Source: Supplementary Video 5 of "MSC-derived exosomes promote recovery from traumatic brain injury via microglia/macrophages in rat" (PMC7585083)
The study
The authors test exosomes from human adipose mesenchymal stem cells (hADSC-ex) in a rat model of traumatic brain injury, and examine how neural cells interact with them in the brain and in culture.

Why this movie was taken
It is one of five videos cited for the culture uptake experiment. Cortical neurons isolated from adult male Sprague-Dawley rats were cultured for 14-20 days until glial cells appeared, giving a mix of neurons, astrocytes, microglia/macrophages and oligodendrocytes. Exosomes labelled with the red membrane dye CM-DiI were added and the culture was imaged for 24 h on a Cytation 5 imaging reader. Single panel: grey is the transmitted-light image of the cells, red is DiI fluorescence. The printed clock runs from 0:00:00 to 24:00:00 (read as hours); the file has 23 frames. Scale bar 300 µm. White and yellow circles are drawn on the frames; the available caption does not explain them, nor say how this video differs from the other four.

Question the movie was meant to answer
Where does the DiI signal appear among the cells of a mixed neural culture, and how does it change over 24 h?

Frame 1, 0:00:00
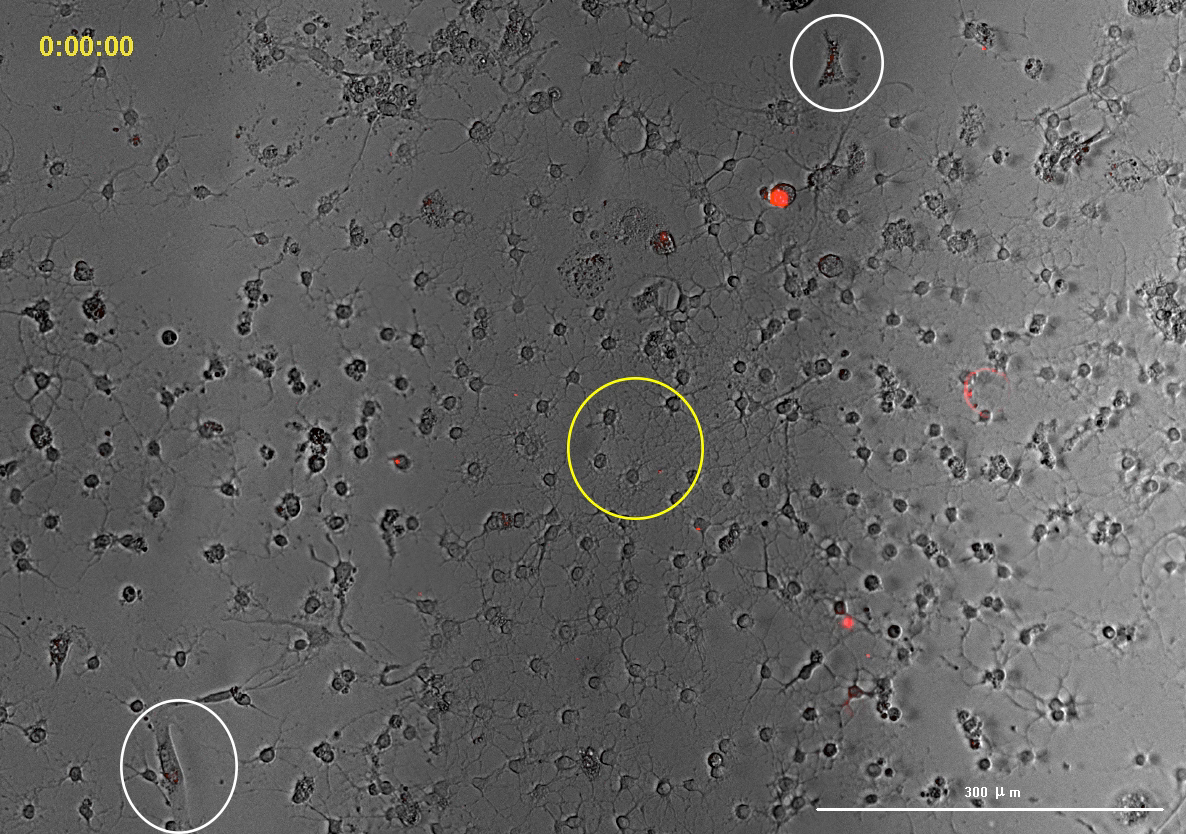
This is a mixed neural culture in which neurons share the dish with glia that clear and recycle material from around them. Small, rounded cell bodies send out fine, branching processes that form a network, as neurons do, though shape alone cannot exclude oligodendrocyte-lineage cells. Among them sit larger, granular or spindle-shaped cells, probably microglia/macrophages or astrocytes, and clumps that look like dying cells and debris.

The experiment asks which of these cells gather exosome membrane. Exosomes are too small to resolve singly, so each visible spot of CM-DiI is probably many vesicles, loaded endosomes or a dye aggregate. In other systems, phagocytes and other cells internalise exosomes by endocytosis or phagocytosis and send much of the cargo to lysosomes. DiI follows lipid, so it can outlast the vesicle or pass to other membranes.

At clock zero, signal is sparse and uneven. The two spindle-shaped cells in the white circles already carry small spots, a few rounded cells are strongly labelled, and most neuron-like cells, including those in the yellow circle, show almost none. Early uptake before imaging began could explain this, as could autofluorescence or dye sticking to dying cells. The bright arc follows no cell outline, so it is not evidence of uptake.

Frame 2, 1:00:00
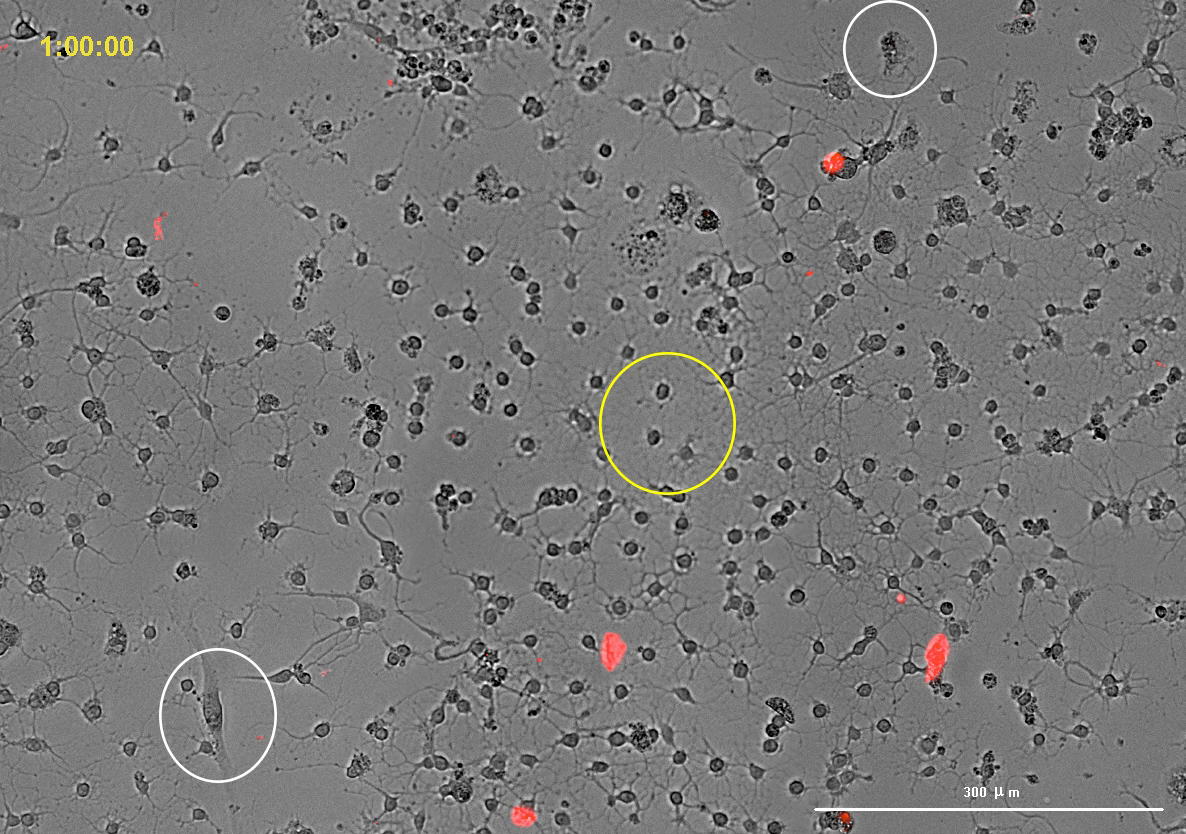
Over this first hour, bulk exosome dye reaches the culture faster than most cells show clear uptake. Two compact DiI-bright bodies appear where there was no comparable signal, the larger about 20 by 45 µm, much bigger than nearby neuron-like somata. It lies between a branched cell and a granular clump, but its glare hides any membrane beneath. It is probably a settled dye or vesicle aggregate, though a labelled phagocyte that moved in is possible. A third bright body, and a granular one with DiI inside its outline, lie at the lower edge, largely outside the first view, so their arrival cannot be timed. The bright body near the upper white circle persists beside its rounded neighbour.

The white-circled cells lose their small spots. The upper one goes from spindle-shaped to a compact, granular body with a ruffled fringe, the kind of remodelling a motile microglia/macrophage could make. The spot loss weakens my suggestion of early uptake, but focus and contrast also changed, so it does not show degradation or release.

The neuron-like network stays intact and almost unlabelled, including in the yellow circle.

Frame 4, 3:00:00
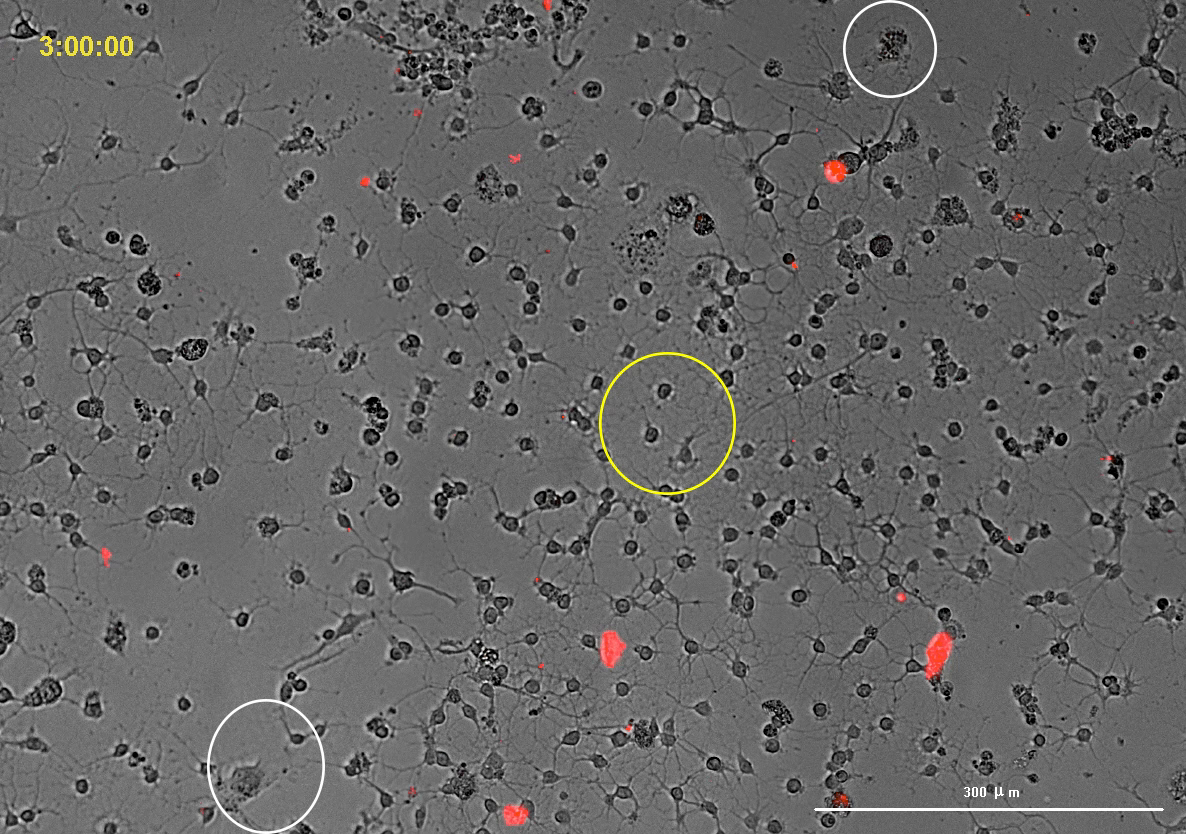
A phagocyte-like cell is now patrolling the dish, while most exosome dye stays outside the cells. The lower white-circled cell trades its spindle for a broad, ruffled body within an hour, then crawls roughly 55 µm in the next; that speed and shape fit a microglia/macrophage better than an astrocyte. It shows no clear DiI yet, so it is moving before any visible loading. The upper circled cell reshapes its fringe but stays put.

The largest DiI-bright bodies barely move, which favours settled vesicle or dye aggregates. By contrast, the granular body at the lower edge travels about 20 µm over two hours with its DiI inside its outline, so some probably phagocytic or dying cells already carry dye. Smaller spots now lie against cells: one appears on a granular clump and remains an hour later, and another, probably the same spot throughout, closes from about 20 µm to the edge of a small rounded cell. Surface capture or process-driven pulling could explain this, as could drift; internalisation is unproven. The yellow-circled neuron-like cells remain unlabelled.

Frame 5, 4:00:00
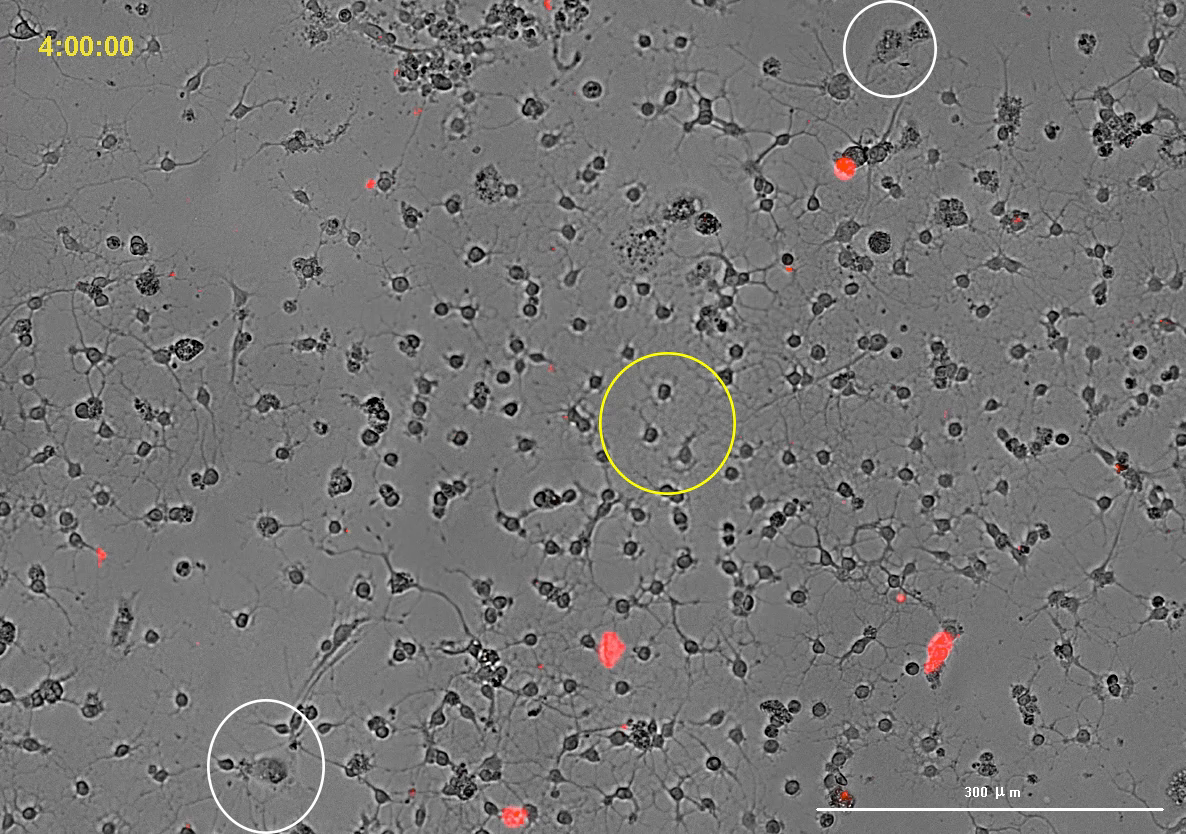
Mobile phagocyte-like cells are now making contact with dye deposits, which could be how exosome material gets from the dish into cells. Near the right edge, a spindle-shaped cell and a granular one now adjoin a dark, debris-like body. The DiI spot that lay beside this body now overlaps it. Engulfment of debris together with attached dye would look like this, but so would a cell lying over or under it.

The DiI-bright body below the upper white circle shifts about 8 µm along with its rounded neighbour. The two are probably attached, so this one fits a free, settled aggregate less well than I suggested. The other large bodies stay put.

The lower circled cell crawls roughly another 25 µm, still without clear DiI, so motility alone does not load a cell. The upper one loses its fringe and now lies against a second granular body, perhaps a neighbour or debris. The yellow-circled neuron-like cells remain in place and unlabelled.

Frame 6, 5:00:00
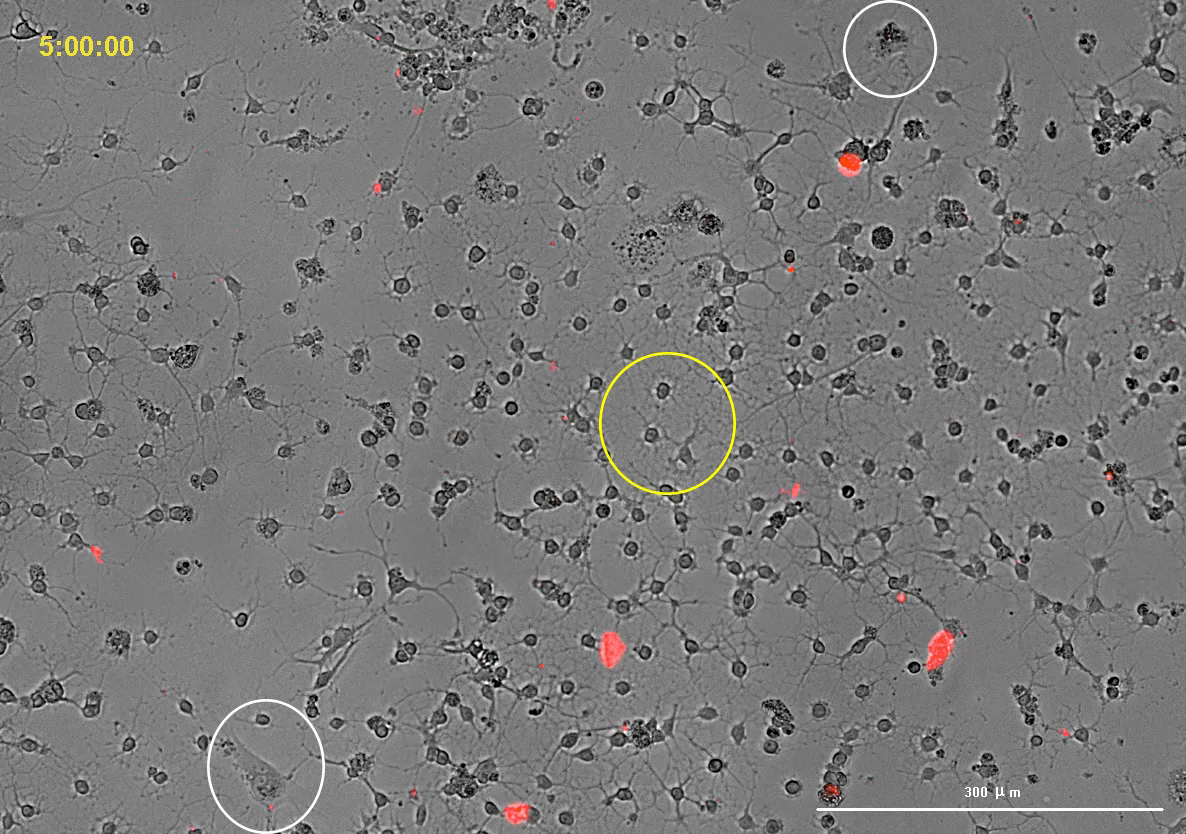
Granular, probably phagocytic cells now carry some exosome dye with them, better evidence of capture than contact alone. Near the right edge, the granular cell and dark body draw into one compact cluster that shifts about 10 µm; its DiI spot shifts too, while the spindle-shaped cell separates. Near the lower right, another spot travels a similar distance with its granular cell or clump. Moving together argues against dye lying on the dish, and engulfment would explain it, but so would firm attachment to the surface.

The lower white-circled cell spreads into a broad triangle with extended corners, as a crawling macrophage can, though a flat astrocyte remains possible. A small DiI spot now lies at its lower margin, its first clear dye contact since the early spots vanished.

New deposits still arrive. One lies smeared above a cell clump; another lands among the processes of a neuron-like cell near the lower right, about 15 µm from its soma, so dye also reaches neurons' surfaces. The yellow-circled neuron-like cells remain unlabelled.

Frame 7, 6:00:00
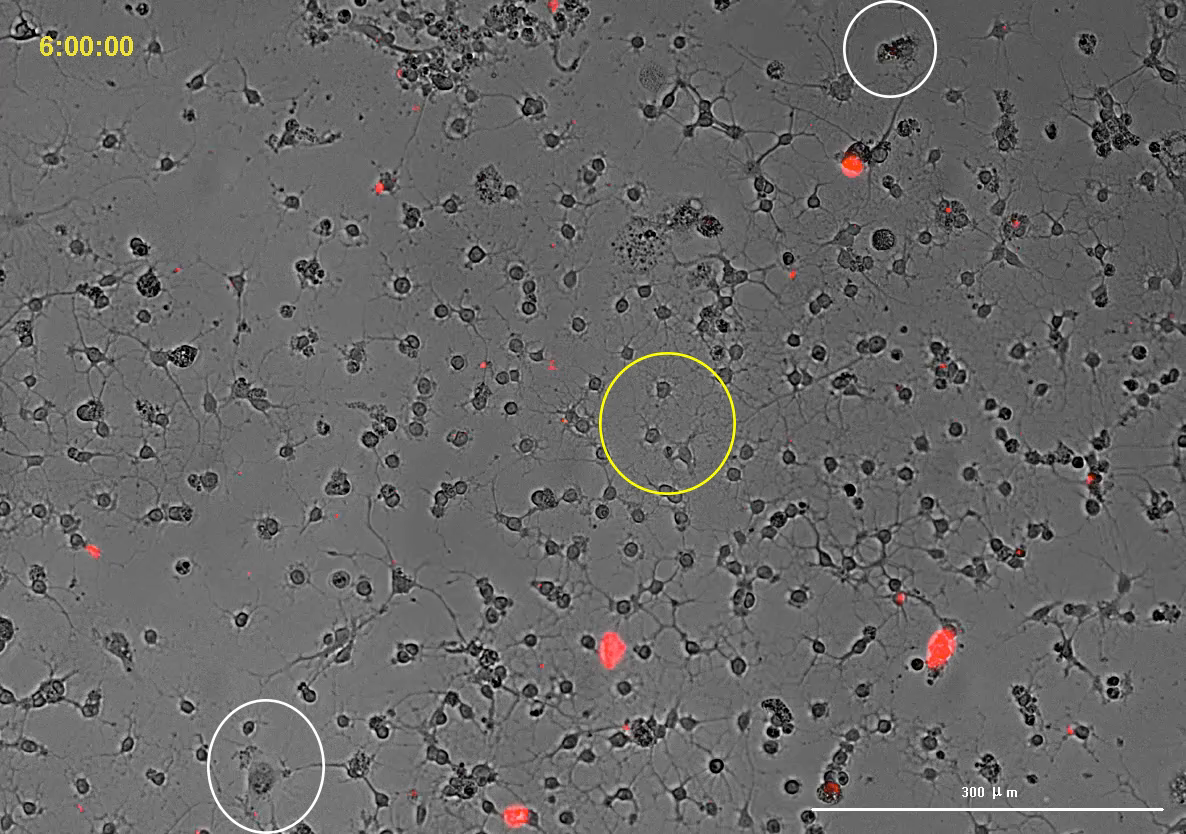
Exosome dye is now gathering on granular clumps, which probably contain phagocytes or dying cells, rather than spreading evenly through the neurons. Right of centre, two clumps that had little or no signal each gain a compact DiI spot, while the spot on a neighbouring granular cell persists. Phagocytic capture would explain this, as would dye sticking to exposed, damaged membranes. The deposit near the lower right moves in until it abuts its neuron-like soma, so pulling or adhesion can hold dye on a neuron too.

The cluster near the right edge travels another 15–20 µm and narrows, still carrying its spot. A chain of dark, granular bodies, probably dying cells, meanwhile closes on it: its leading body shifts about 25 µm and now touches the cluster. The smeared deposit has gone without an obvious recipient, so it was probably drifting past.

The upper white-circled cell draws in its skirt and shows faint DiI specks within its dark outline. The lower one retracts from a broad triangle to a rounded granular body and loses its marginal spot, so that contact gave no visible lasting load. The yellow-circled neuron-like cells remain unlabelled.

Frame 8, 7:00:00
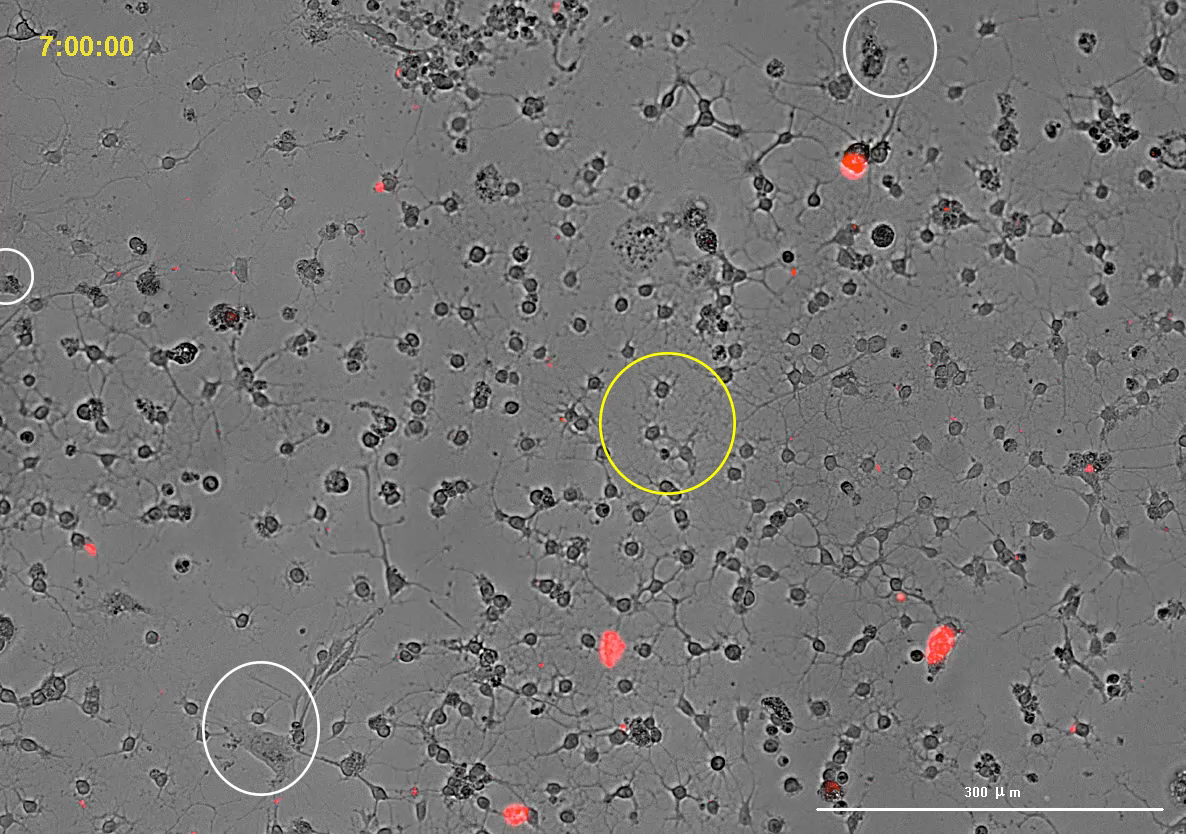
A dye-carrying, probably phagocytic cell near the right edge now seems to be collecting dying cells. Within an hour the narrow cluster opens into a broad cell with a flattened skirt, packed with round bodies, and most of the dark chain that had just touched it is no longer beside it. Engulfment or gathering of those bodies would explain both changes, though cells piling together would look similar. Its DiI spot stays among them through this reshaping, which favours firm capture over loose attachment; a spot above or below the cell is still possible.

At left, a dark granular cell with DiI inside its outline appears where none lay an hour ago; it either crawled in or settled from the medium. The deposit on the neuron-like soma near the lower right stays at its margin.

Not all contacts last. One right-of-centre clump loses its central spot and a neighbouring granular cell's spot fades, so my earlier "gathering" was partly transient, although slight refocusing may contribute.

The upper white-circled cell now moves about 20 µm and elongates; the lower one spreads again without clear DiI. A newly circled granular cell at the left edge is also unlabelled, as are the yellow-circled neuron-like cells.

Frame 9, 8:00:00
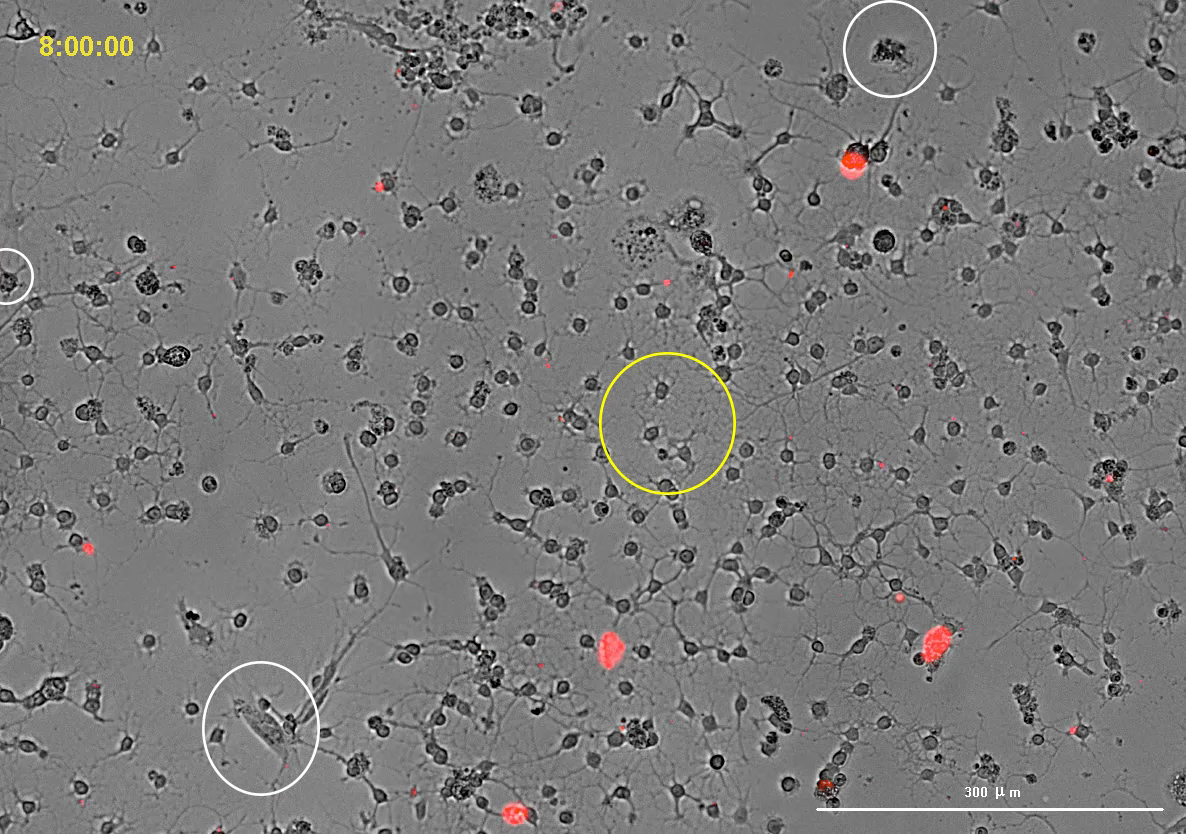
Exosome dye stays with one group of reshaping granular material, while other mobile cells remain empty, so contact or motility alone does not decide who loads. The dye-bearing cell near the right edge folds its skirt back into a compact cluster and shifts about another 20 µm with its DiI spot still among the dark round bodies it gathered. That persistence strengthens the case for engulfment, though several cells stuck together would also carry a spot.

The dark DiI-bearing granular cell at left has vanished, so it was probably loosely attached or floating rather than a crawling carrier. A flat granular cell nearby appears to have moved about 75 µm and now bears two dark bodies, consistent with a phagocyte collecting debris, but without clear DiI. The lower circled cell becomes a spindle and the upper one compacts, both without obvious load.

Small spots also touch neuron-like cells at left: one at a process tip now lies nearer its soma, suggesting surface binding or process shortening, not proven uptake. The yellow-circled cells remain unlabelled.

